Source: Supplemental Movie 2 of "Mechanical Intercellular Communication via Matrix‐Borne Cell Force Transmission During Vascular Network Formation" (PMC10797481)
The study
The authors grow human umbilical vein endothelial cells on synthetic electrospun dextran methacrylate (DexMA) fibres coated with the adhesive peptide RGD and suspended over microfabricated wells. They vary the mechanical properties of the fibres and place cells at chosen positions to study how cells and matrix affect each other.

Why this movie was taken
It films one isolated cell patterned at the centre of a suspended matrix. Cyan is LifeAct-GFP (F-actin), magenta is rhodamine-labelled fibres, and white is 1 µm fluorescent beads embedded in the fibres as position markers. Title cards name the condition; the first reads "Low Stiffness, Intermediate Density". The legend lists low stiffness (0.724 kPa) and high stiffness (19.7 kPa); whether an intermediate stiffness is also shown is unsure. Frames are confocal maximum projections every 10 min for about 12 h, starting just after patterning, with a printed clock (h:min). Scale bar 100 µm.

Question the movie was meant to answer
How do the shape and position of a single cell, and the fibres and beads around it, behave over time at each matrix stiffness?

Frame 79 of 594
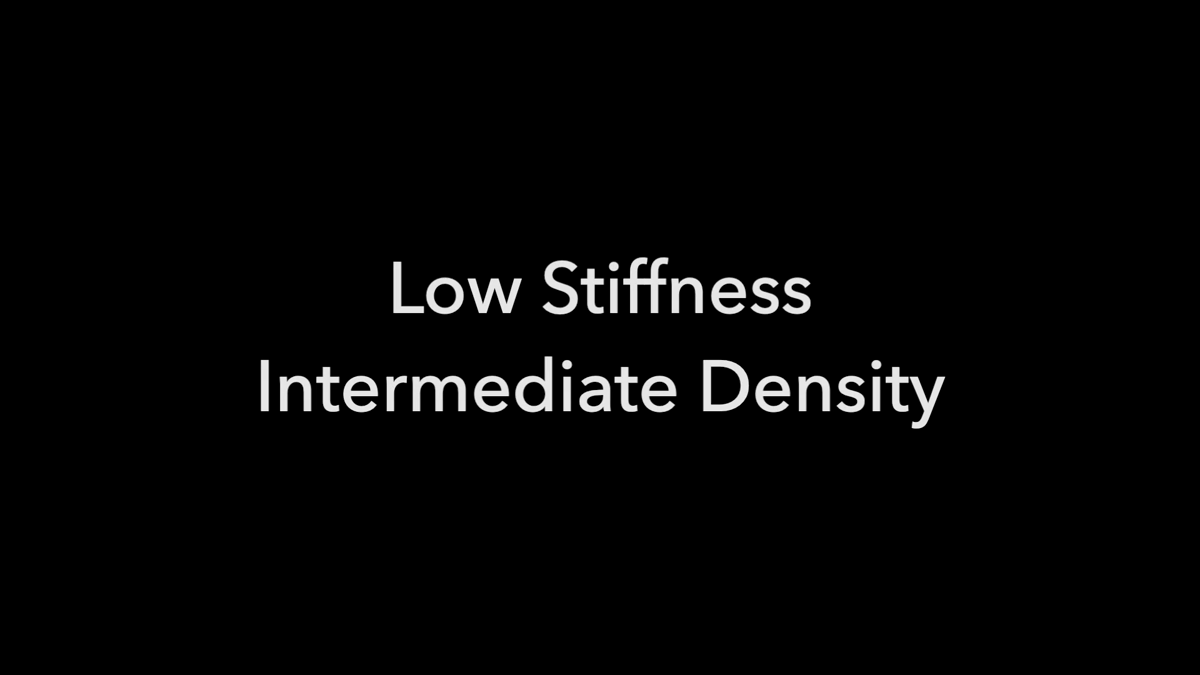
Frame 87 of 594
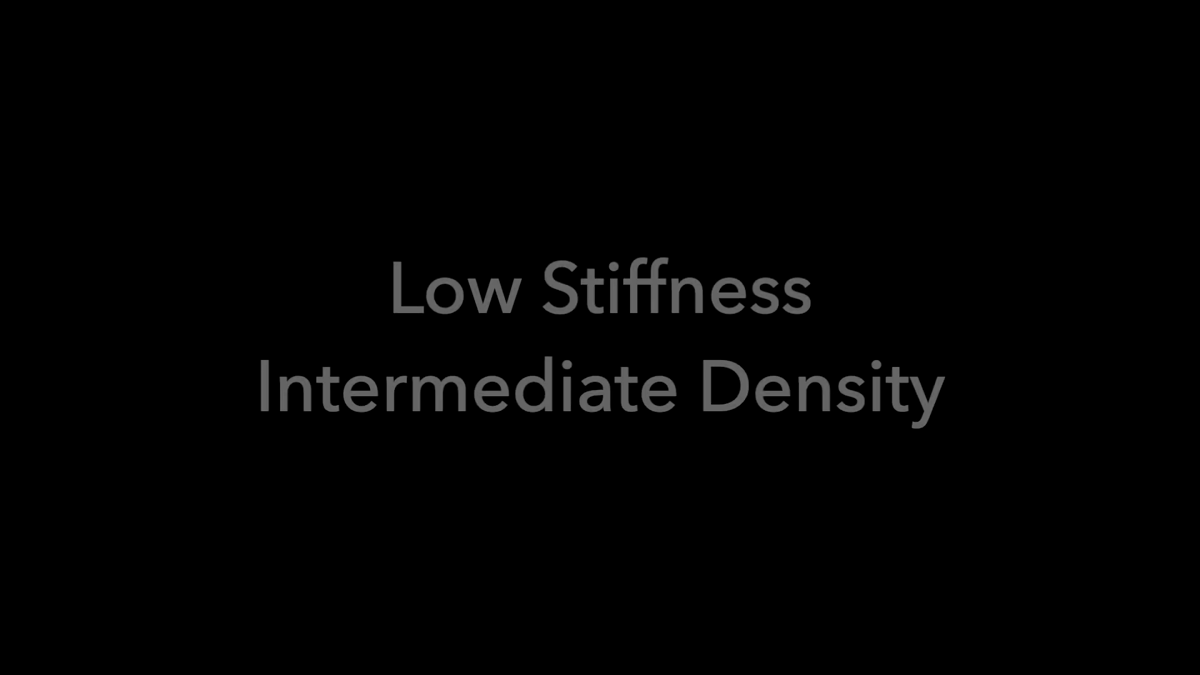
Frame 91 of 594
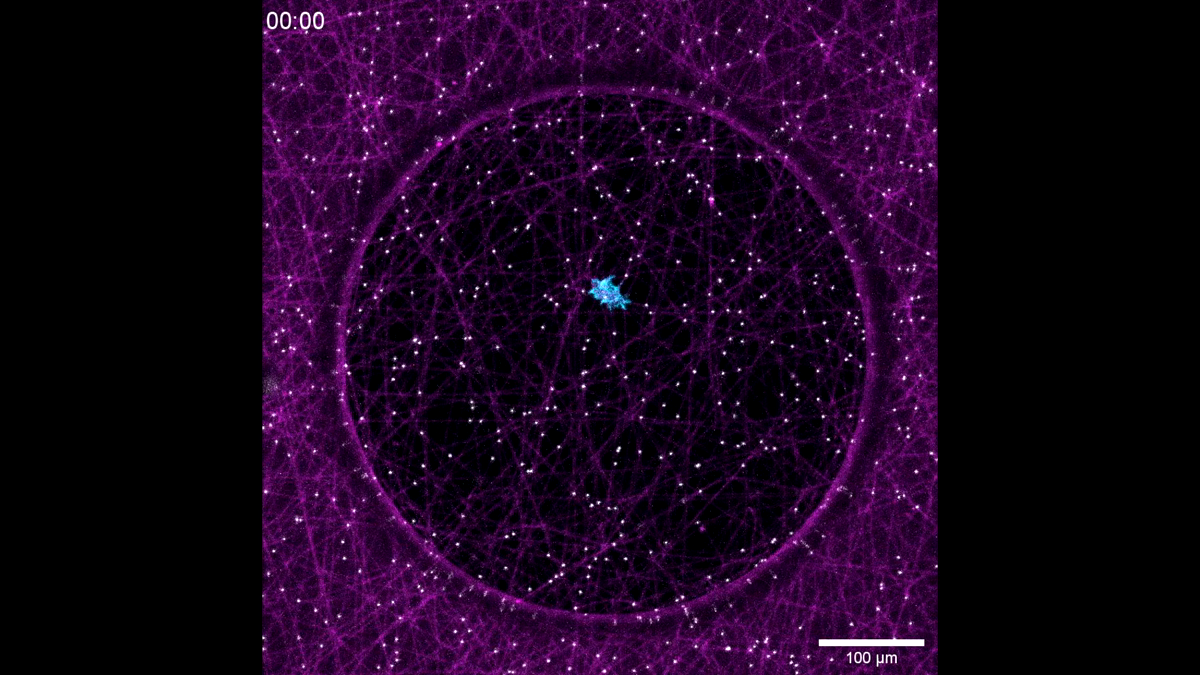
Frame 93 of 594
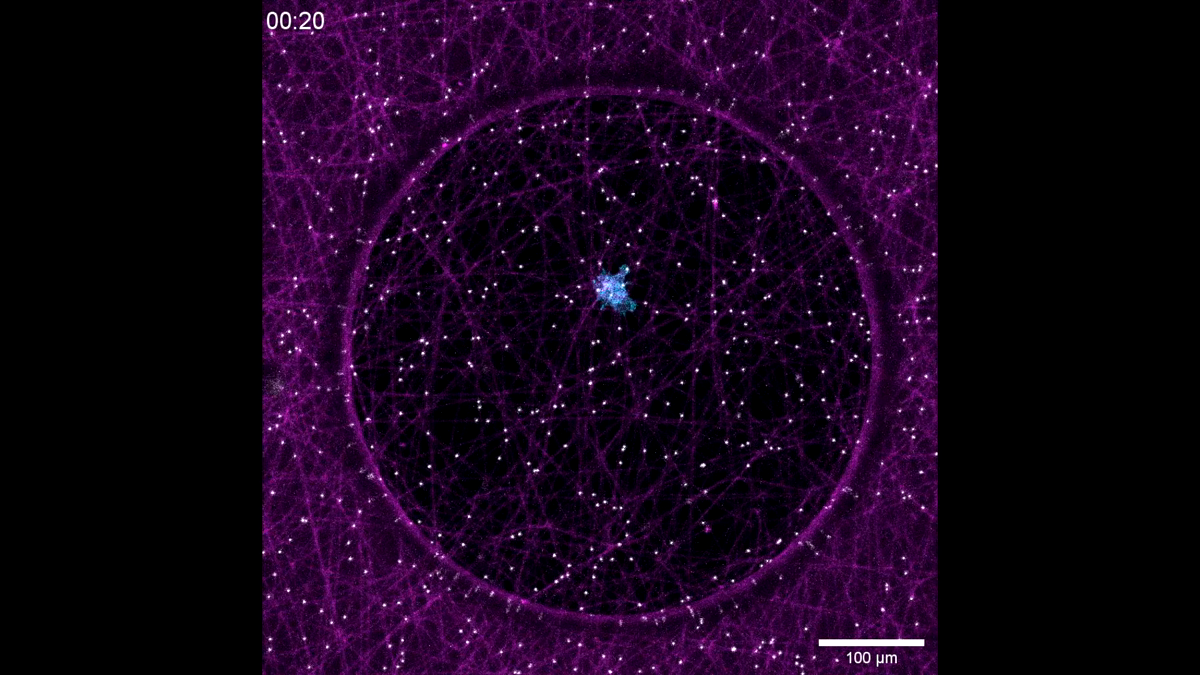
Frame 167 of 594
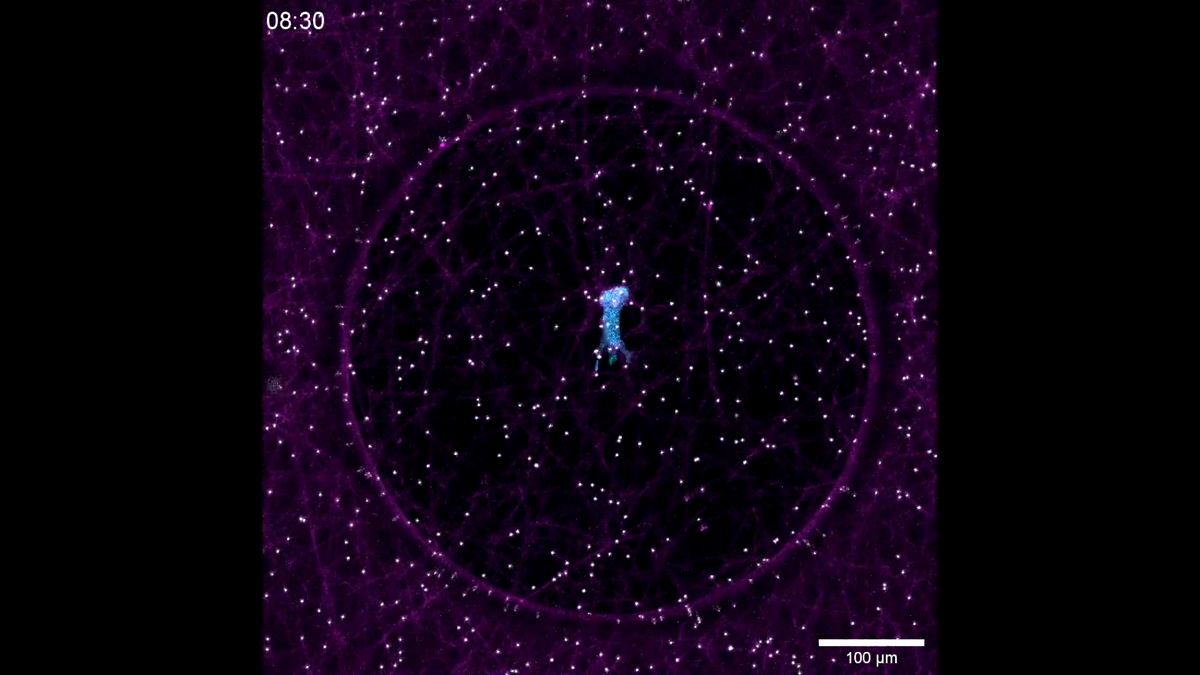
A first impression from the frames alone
About five hours of reversible rounding at peak recruitment, without division or death. Seen: the cell spreads, gathers matrix, becomes a bright ball about 25 µm wide by about 02:30, stays round through 07:30, then elongates as one cell. Established: mitotic rounding is usually much shorter and ends in two cells, and a dying cell does not re-extend. Inference: on compliant fibres, spreading may switch between two states, with contraction outrunning what adhesions can support and a slow process (adhesion rebuilding, matrix relaxation or myosin down-regulation) timing the return. The other two cells did not show a comparable phase after first spreading. A companion movie on sparser soft fibres, cited in the summary, reportedly shows similar rounding, so it may not be a one-off.

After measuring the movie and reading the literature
Soft-fibre vessel cells ball up, then re-spread
On very soft fibres, 3 of 7 blood-vessel cells examined spread, became a ball for roughly three to five hours and then stretched out again without dividing, while none of 6 cells on stiffer fibres did so for hours; what causes it is untested.

What could not be shown comes first. No movie here carries an adhesion or myosin marker and the single-cell ones have no nuclear marker, so the cause is untested. The contrast with stiffer fibres, 3 of 7 soft cells against 0 of 6, gives p = 0.19. Beads on intermediate fibres also spring back by about a quarter without lasting rounding, so recoil is not proof of rounding-linked adhesion loss.

The event itself is real. The main soft-fibre cell spreads to about 2,500 µm², gathers fibres, and within about 20 minutes becomes a ball of about 1,100 µm². It stays round for about five hours, at every threshold tried, then re-extends as one cell. It is 35-39 µm across, not 25. Beads remain sharp, so it is not defocus.

It repeats. The low-density soft cell in S3 rounds briefly, re-spreads, rounds for about four hours and spreads again; one soft aligned cell in S5 does so for about 3.3 hours. Four other soft cells do not: two were round from the start, one only dips, one is unclear. Of six intermediate or stiff cells none rounds for hours; one rounds for half an hour and recovers undivided.

Bead tracking limits the first reader's idea. Inward displacement peaks as the main cell collapses (18.3 µm), then falls to 12.5 and stays nearly still until the cell re-spreads; S3 goes from 10.5 to 7.3 µm. A continuously over-contracted ball should pull beads in, not let them out. A brief over-contraction could still trigger collapse. Matrix relaxation is a poor clock for return, because bead movement had nearly ended one to two hours before. Strong renewed pulling follows in S3, but hardly in the main cell.

Division is unlikely, with one cell emerging and two episodes in one cell, although binucleation cannot be excluded. Death is excluded by re-spreading. Handling or light stress remains open, since rounding windows overlap across movies.

The paper holds part of this: soft cells 'generally remained unspread for the first four hours', Fig 2G dips slightly, and the outlines in Figs 2D and S7B include a small round middle stage. It does not describe cells spreading first, rounding and spreading again. Interphase rounding after partial detachment is known (PMC10165398), as is lasting fibre gathering on these matrices (PMC6327038). I rate it a new case of a known kind. Per-cell area traces from the authors' more than 20 cells per stiffness would settle frequency and stiffness dependence; adhesion and nuclear markers would test cause.

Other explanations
1) Delayed spreading, as the paper words it, with early spreading only transient attachment: fits Fig 2G, and the two S4 cells that never spread first; against it, main and S3 cells reached about 2,500 µm² and moved beads by 10-18 µm before rounding. About 23%. 2) Handling stress or phototoxicity: rounding windows overlap (about 1:40-8 h) across soft movies and even the brief stiff rounding (3:50) falls in them; stiffer cells at the same stated interval mostly stay spread, but dose and session are unknown and the stiffness contrast is p = 0.19. About 16%. 3) Mitosis or failed mitosis: no second daughter, 3-5 h, S3 cell rounds twice; binucleation cannot be checked. About 5%. 4) Sustained over-contraction: beads move outward. About 5%. 5) Focus or display artefact: about 1%.

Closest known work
PMC10797481 (source, opened): the nearest. Same cells and movies; reports a mean four-hour unspread, recruiting phase and draws the outlines; not the per-cell cycle or bead recoil. PMC10165398 (opened, passages): interphase cells actively round after partial de-adhesion by Accutase or EDTA and can re-spread on transfer; here no reagent is added and cells re-spread in place. PMC6327038 (opened, passages): same laboratory, endothelial cells on DexMA, lasting recruitment over the first four hours with limited recovery after lysis; matches the retained ~70%, no reversible rounding in passages read. PMC7482025, PMC2711623 (abstract openings only): cells small and round on soft linear gels as a steady shape. Left as new: the per-cell sequence in 3 soft cells and its bead time course in 2.

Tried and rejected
Recoil as a signature of rounding: weakened, because the intermediate matrix recoiled by a similar fraction without it. Stiffness dependence: 3/7 against 0/6, p = 0.19. First bead tracking used duplicated frames and few near tracks; redone. One script failed. S1 counts of round objects: soft 5-13, stiff 1-8 per field from 1 h on, but they mix never-spread, rounded and dead cells. Thresholding of the two faint stiff cells also picks up fibres, so they were judged by eye. S5 soft right-cell duration by threshold (4.33 h) includes late fragments; frames give about 3.3 h. S5 soft left cell has long round runs by threshold, but prior spreading and return are unclear, so it is not counted. Searches found nothing closer; only open papers are reachable.

